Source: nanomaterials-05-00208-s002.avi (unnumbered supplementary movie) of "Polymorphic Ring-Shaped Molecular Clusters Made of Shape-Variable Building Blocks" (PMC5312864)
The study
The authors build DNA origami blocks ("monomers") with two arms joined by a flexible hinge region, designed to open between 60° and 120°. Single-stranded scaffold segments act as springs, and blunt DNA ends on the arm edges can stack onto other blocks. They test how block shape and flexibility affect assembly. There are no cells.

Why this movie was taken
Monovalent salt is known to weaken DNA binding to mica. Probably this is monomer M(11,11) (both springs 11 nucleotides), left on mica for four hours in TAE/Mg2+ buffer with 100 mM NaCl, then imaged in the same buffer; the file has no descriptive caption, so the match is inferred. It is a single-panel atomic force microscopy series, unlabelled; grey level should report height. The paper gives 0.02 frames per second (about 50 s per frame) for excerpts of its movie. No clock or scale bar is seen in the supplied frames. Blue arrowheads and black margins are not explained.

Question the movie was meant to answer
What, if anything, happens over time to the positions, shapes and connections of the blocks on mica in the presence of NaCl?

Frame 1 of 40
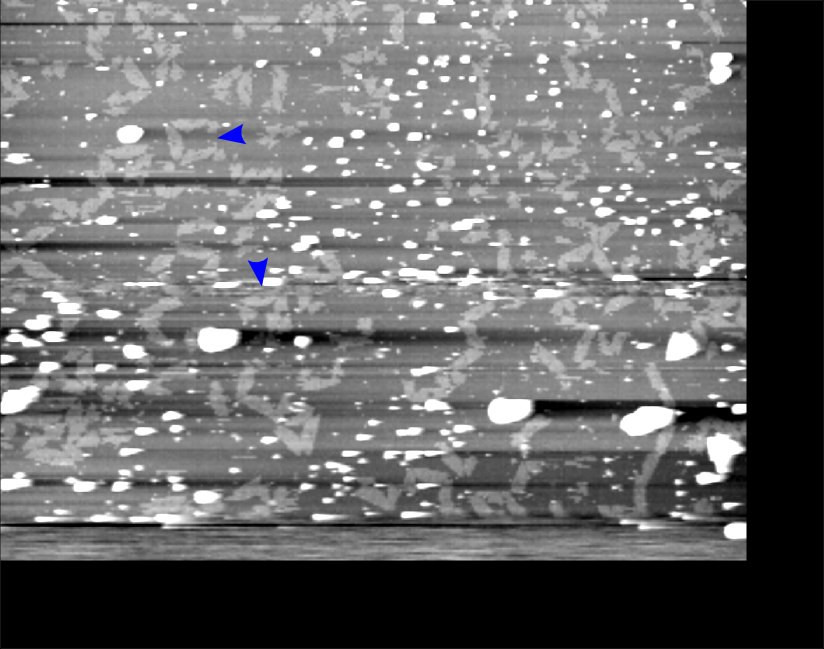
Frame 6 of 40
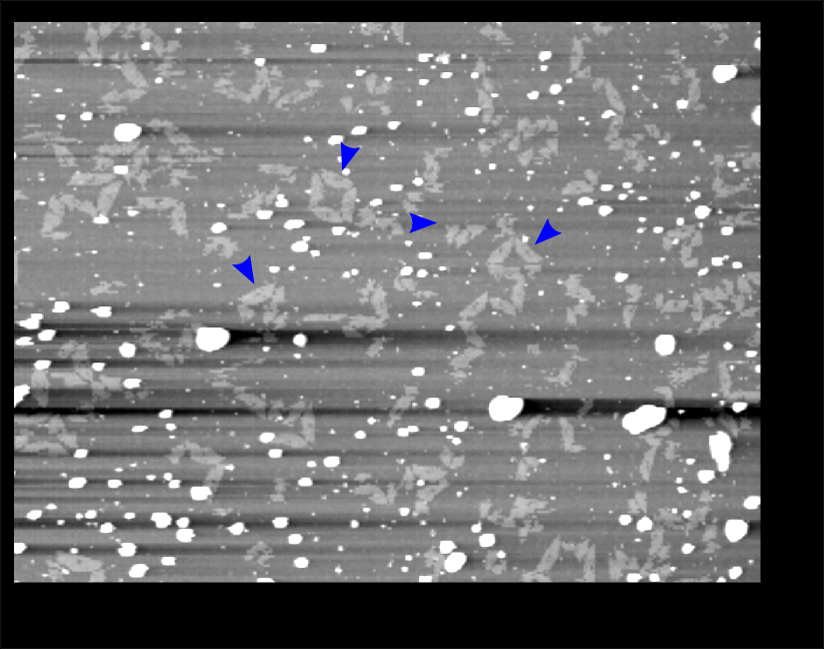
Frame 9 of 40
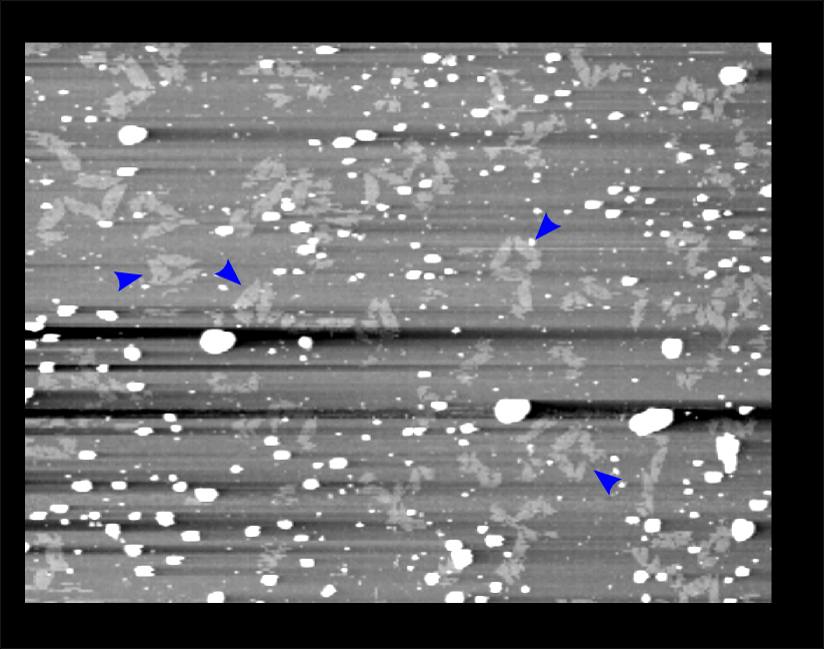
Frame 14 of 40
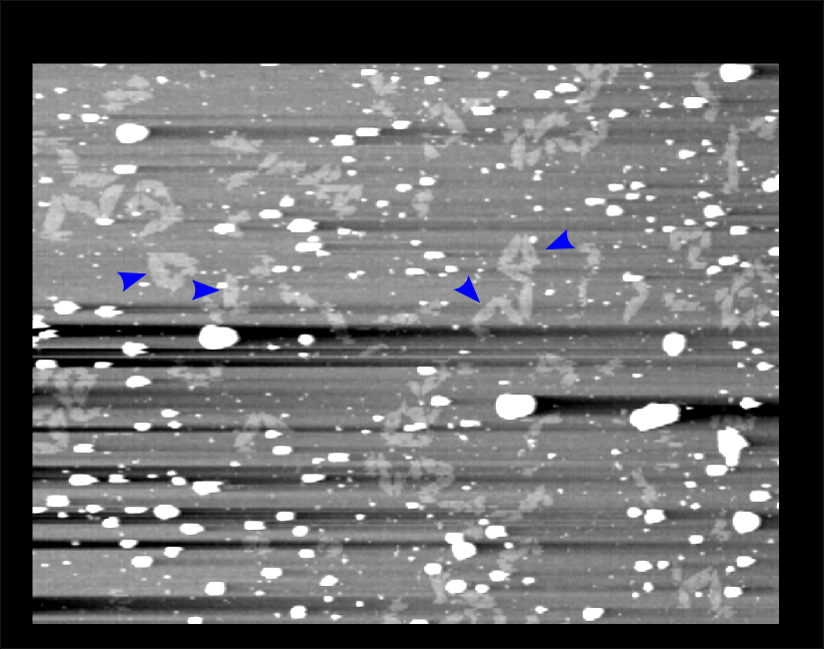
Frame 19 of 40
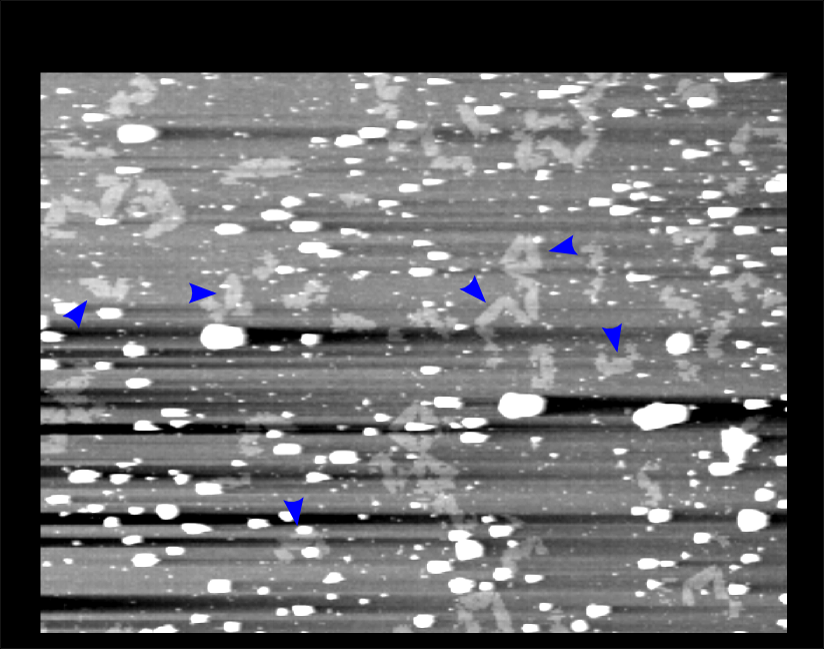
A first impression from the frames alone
A four-sided loop becomes a compact triangle and stays one. Seen: the loop is four-sided around bare mica in frame 9. It is a tighter triangle by frame 11 and keeps that outline through frame 40 while its surroundings turn over. Inference: the assembly changed ring order, either by expelling or folding in one side or by one joint changing angle, and settled in a longer-lived state. If so, a surface-bound hinged origami corrected its ring size without dispersing first. Seams are unresolved, so block number is unknown, and local pinning could also explain the persistence.

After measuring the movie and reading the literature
Open three-block DNA ring closes into triangle
In one event in one movie, a four-cornered loop of hinged DNA blocks on mica becomes a closed triangle between two scans about 50 seconds apart and stays one; the authors show this event in their Figure 2e as an open three-block ring closing, so a change in the number of blocks is not needed to explain it.

This rests on one event in one movie, and three tests that would settle the mechanism are missing or failed: block number could not be fixed from area, hinge angles could not be measured, and the second movie file is a pixel-identical copy, so there is no replicate.

The blocks are two-armed DNA origami hinges whose blunt arm ends stack on one another. In a closed ring each corner is a hinge and each side is two arms stacked end to end. A three-block ring with one broken bond therefore need not look like a triangle with a gap: its two unpaired arms splay and the outline has four corners.

The change is real. With frames registered to the bright particle at the apex, and over twelve segmentation settings, the enclosed bare mica in frames 7-10 is 248-389 px in 44 of 48 readings; the other four leak through a seam. In frames 11-40 it is never above 156 px, in 360 of 360 readings. The drop falls wholly between frames 10 and 11, about 50 s at the stated rate. Frames 3-6 mostly fail the same test, because faint or noisy seams break the outline, so the loop's earlier shape is judged by eye. Two cruder measures each have one contrary frame: head width in frame 20 and row gap in frame 34.

A change of ring order is not supported. Before the step the two upper sides are full length, while the lower right side is a stub about half as long, as a lone arm would be. The simplest reading is an open trimer that closes. What drove it, whether the tip helped, and whether stacking or pinning kept it closed are untested.

The source paper says this. Figure 2e shows the object with the same arrowhead, labelled 'Open 3-mer to closed 3-mer', 50 s. Figure S10, from the same protocol, shows other closed and mismatched clusters but no trimer closing.

One detail goes beyond the label. In frame 7 three pieces lie along the bottom; later there is a full base plus a separate strip on the tail side, visible by eye through frame 40. The ring may have swapped a bond with its neighbour for a bond within itself. This is an even bet from one event. The nearest opened outside work is reorganisation of stacked origami lattices on bilayers and designed tile displacement. Faster scans at several tip forces would decide it.

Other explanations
(1) A true four-block ring loses or folds in one block: about 4%. For: four corners; area data do not exclude it. Against: the lower right side is only about half length, with a gap beside it in frame 6. (2) Replacement by a different triangle in the unseen 50 s: about 4%. For: neighbours turn over within a frame. Against: bead, apex position and tail are kept across frames 10-11. (3) Drift, drag or scan distortion as the whole cause: about 2%. For: scan noise hides the loop in frames 4-5. Against: the shape relative to a fixed bead is open in frames 7-10 and closed in 30 of 30 later frames. Tip-assisted closure remains untested. (4) Pre-existing triangle with a block lying against it in frame 9: not supported; the hole is large and there is no straight base in frames 7-10.

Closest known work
PMC5312864 (source, opened): the same event, figured and labelled. Left over: only the possible exchange of partners between tail and ring, and the 30-frame lifetime. 
Nearest outside paper: PMC4560778 (opened): high-speed AFM of blunt-end stacked crosses reorganising by association and dissociation and filling defects; same kind of on-surface correction, but rigid tiles, lattices and a lipid bilayer. 
PMC6299139 (opened): one origami tile displaces another through toehold and branch migration; same logic as a partner swap, but by designed edge staples between separate tiles. 
PMC9853508 (opened): review of Na+-driven mobility on mica and blunt-end lattices, citing Aghebat Rafat 2014 and Woo and Rothemund 2014, not opened. PMC12058615 (opened): defect annealing in triangle lattices on mica. PMC9268156 (opened): review of rearrangement on bilayers.

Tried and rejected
Apex angles from outer edges: jump by tens of degrees between near-identical frames; discarded. Row-gap measure: frame 34 gives an open-like 376 px, contradicted by the hole test. Area as proof of conserved block number: ranges overlap and the measure drifts upward later; withdrawn as evidence. The earlier statement that the hole never exceeds 60 px holds only at one setting; the limit over all settings is 156 px. s003 as a replicate: identical file. Searches for partner exchange of stacked origami on a surface gave nothing closer than tile displacement.

